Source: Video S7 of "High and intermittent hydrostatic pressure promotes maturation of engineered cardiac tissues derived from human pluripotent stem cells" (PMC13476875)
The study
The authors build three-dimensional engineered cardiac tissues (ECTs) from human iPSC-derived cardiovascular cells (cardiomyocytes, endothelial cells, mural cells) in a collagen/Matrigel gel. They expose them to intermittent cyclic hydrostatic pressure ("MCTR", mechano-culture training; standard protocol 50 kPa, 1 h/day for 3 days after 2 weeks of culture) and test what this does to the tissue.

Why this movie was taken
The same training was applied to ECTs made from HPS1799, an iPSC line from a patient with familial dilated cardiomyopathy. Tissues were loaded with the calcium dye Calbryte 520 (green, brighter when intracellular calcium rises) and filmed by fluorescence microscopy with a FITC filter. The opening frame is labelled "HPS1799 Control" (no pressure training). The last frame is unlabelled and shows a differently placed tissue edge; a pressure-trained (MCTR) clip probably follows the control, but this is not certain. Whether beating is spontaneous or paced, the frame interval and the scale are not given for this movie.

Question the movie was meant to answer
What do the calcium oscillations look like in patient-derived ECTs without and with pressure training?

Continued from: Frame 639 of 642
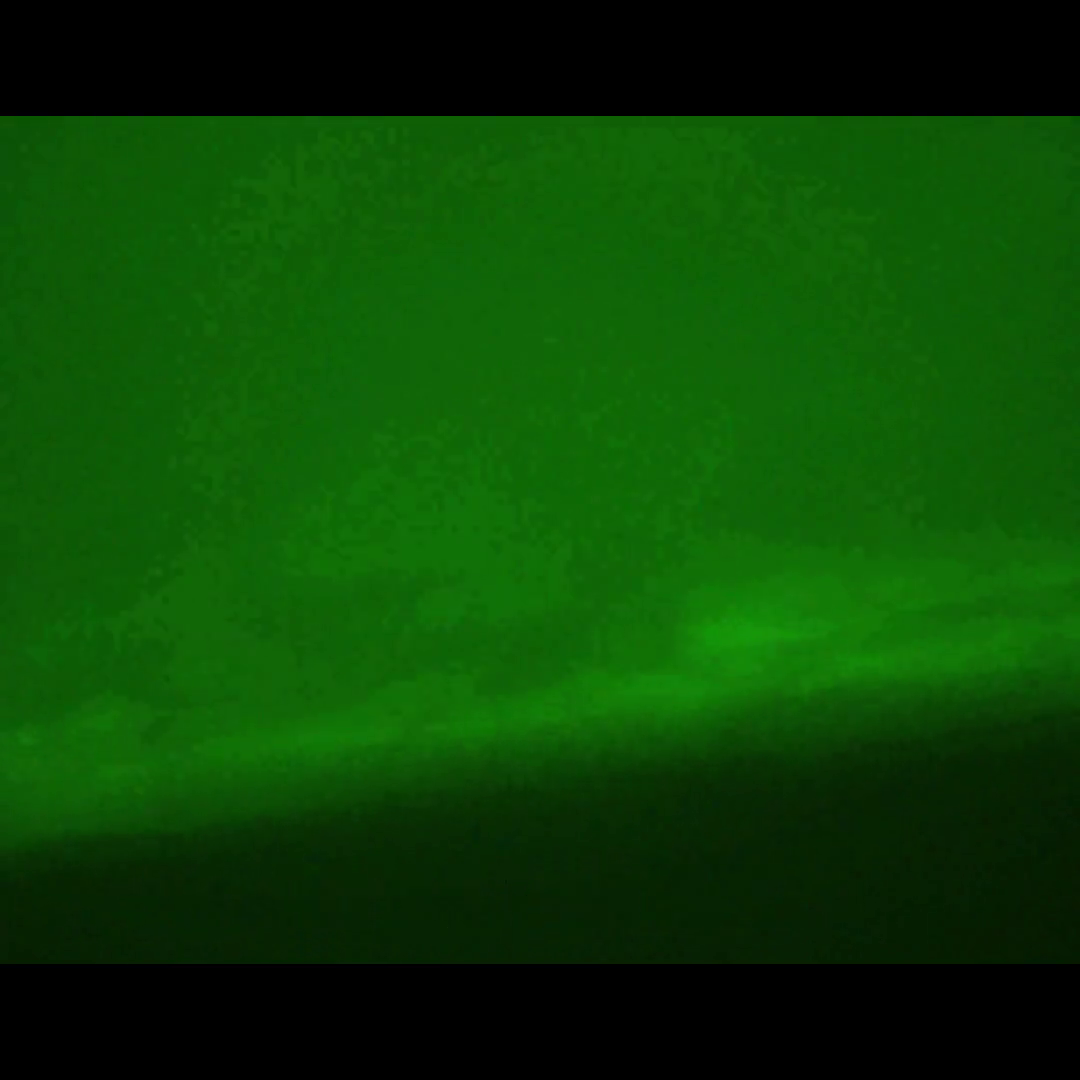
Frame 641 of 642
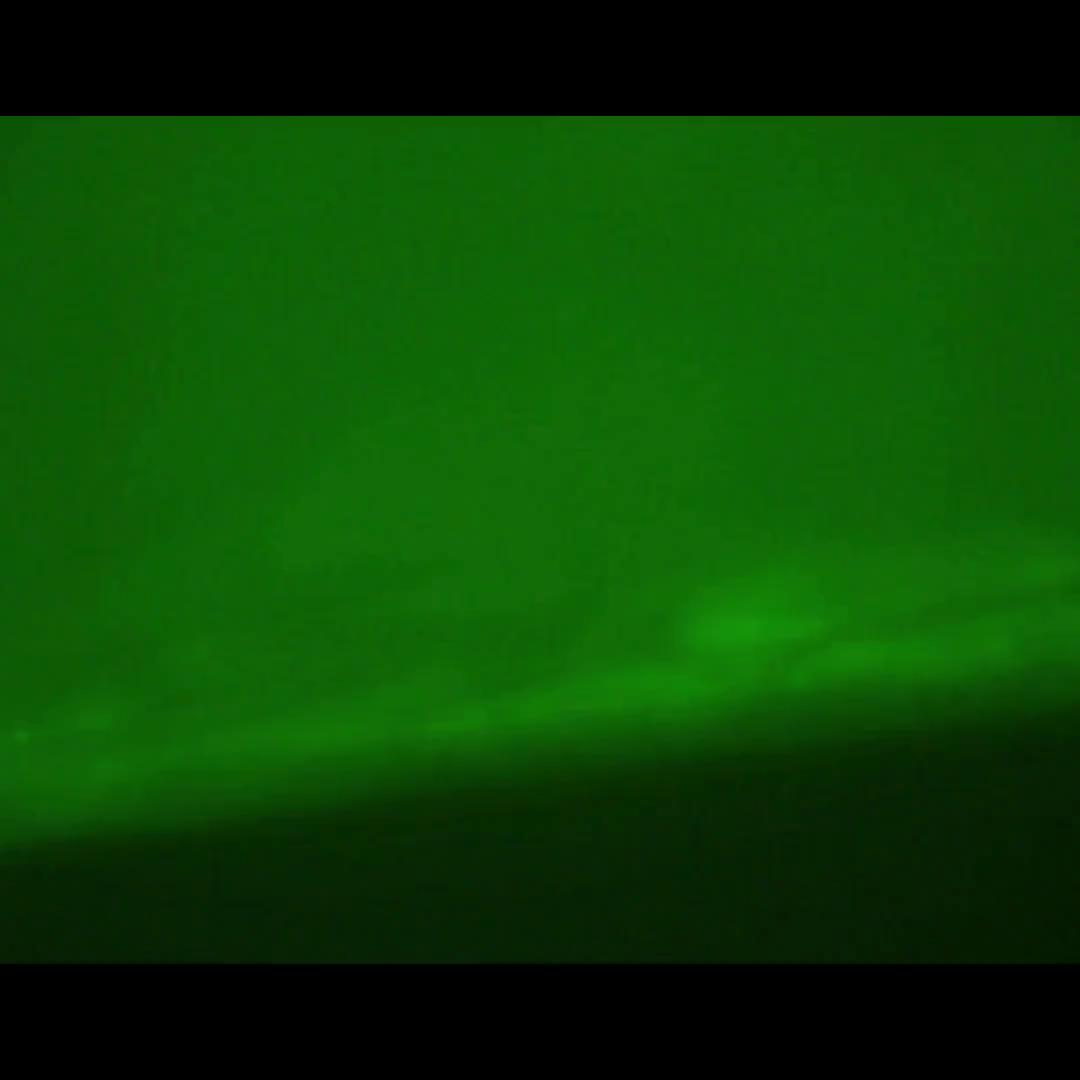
The trained myocytes keep shortening late in the calcium-high phase of the same beat. The free edge and cluster move a little further inward from 639 to 641, while the cluster's Calbryte 520 signal stays high but slips slightly, continuing a small decline since about 635. That fits cross-bridges still building force as SERCA and sodium-calcium exchange begin to lower calcium, though the decline is too small to mark the start of recovery with confidence.

The interior mottling is gone and the whole interior steps slightly brighter at once, while the cluster does not. That points to a refresh of the compressed picture and not calcium release, and some of the strands' crispness at 639 was probably compression too. The inward movement follows the same direction it had over the preceding frames, so it is more likely to be real.

The clip is about to end before this beat recovers. Overall, both tissues show repeated calcium release coupled to shortening near the margin. Without matched pacing, frame timing and more tissues, the movie cannot show whether training changed the patient cells' rate, transient size or recovery.

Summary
Cardiomyocytes in these patient-derived tissues turn repeated calcium release into contraction. In working myocytes, calcium entry triggers sarcoplasmic reticulum release and troponin binding allows shortening; SERCA and sodium-calcium exchange then clear calcium. Calbryte 520 reports the calcium side, and inward movement of the free edge reports shortening.

The untrained tissue (frames 1 to 323) cycles calcium in a myocyte cluster at its margin, with 15 releases spaced 20.5 ± 1.1 frames. In its last beat, calcium is low at 303, has risen by 305 before much shortening, stays high with inward movement to 311, is falling by 313 while the tissue is still shortened, and has recovered by 319.

The pressure-trained tissue (from 325) repeats the order: at 555 calcium is high before full shortening, by 563 the tissue is fully drawn in, by 569 calcium has fallen while it is still partly shortened. Twelve releases are spaced 25.7 ± 1.2 frames. The clip ends with calcium still high at 641. In both tissues calcium rises within about two to four frames, the signal stays above half height for about 54% of the beat, and peaks show no rundown. Movement in depth may add to the signal.

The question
The movie answers the question partly. Both tissues show regular, contraction-coupled calcium oscillations near the margin. The control shows them throughout frames 1 to 319 and the trained tissue throughout 325 to 641. The trained beat is longer, about 26 against 20 frames, its edge moves about twice as far across the picture, and brightening reaches further: strands and nearby interior brighten by roughly 5 to 9% per beat, against about 2% beside the control's cluster. The movie does not show whether training improved calcium handling. Pacing, frame interval, scale and exposure are unknown, only one field represents each condition, and movement affects brightness, so transient size and recovery speed cannot be compared.

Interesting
1. Calcium leads shortening by about two to three frames at half height, and relaxation trails the calcium fall by about two frames in the trained tissue and about one in the control, which is below the two-frame sampling. In other iPSC-derived cardiomyocytes contraction also started only after calcium rose, but in healthy cells it often fell slightly before calcium did [PMC5754453]. Calcium unbinding from troponin, cross-bridge detachment or gel viscoelasticity could set a relaxation lag here. I am confident in the order at onset, less in the lag at relaxation or its cause. Fast paired calcium and force recordings, with and without a myosin inhibitor to remove movement, would test it.

2. Calcium cycling is strong near the margin and weak deeper. The deep interior does brighten at the beat frequency, but by only about 1% in the control and 2 to 4% in the trained tissue. In the study's Video S4 the interior swings by more than 20% in both conditions. Core myocytes here may be sparse, poorly oxygenated or weakly cycling, or out-of-focus light may hide them; scattered cluster light could also produce the small swing. I have low confidence in any of these. Light-sheet calcium imaging, then troponin and hypoxia staining of sections, could separate them.

3. The trained tissue takes more frames per beat. If unpaced and filmed at the same rate, this could mean altered pacemaker currents, perhaps through maturation, or ordinary tissue variation. In Video S4, of spontaneous beating, the difference runs the other way, about 41 frames untrained and 31 trained, which argues against training simply slowing the beat. I am sure of the difference in frames, but not of a training effect. Recording replicate tissues before and after training, unpaced and then paced, with known frame timing, would test it.

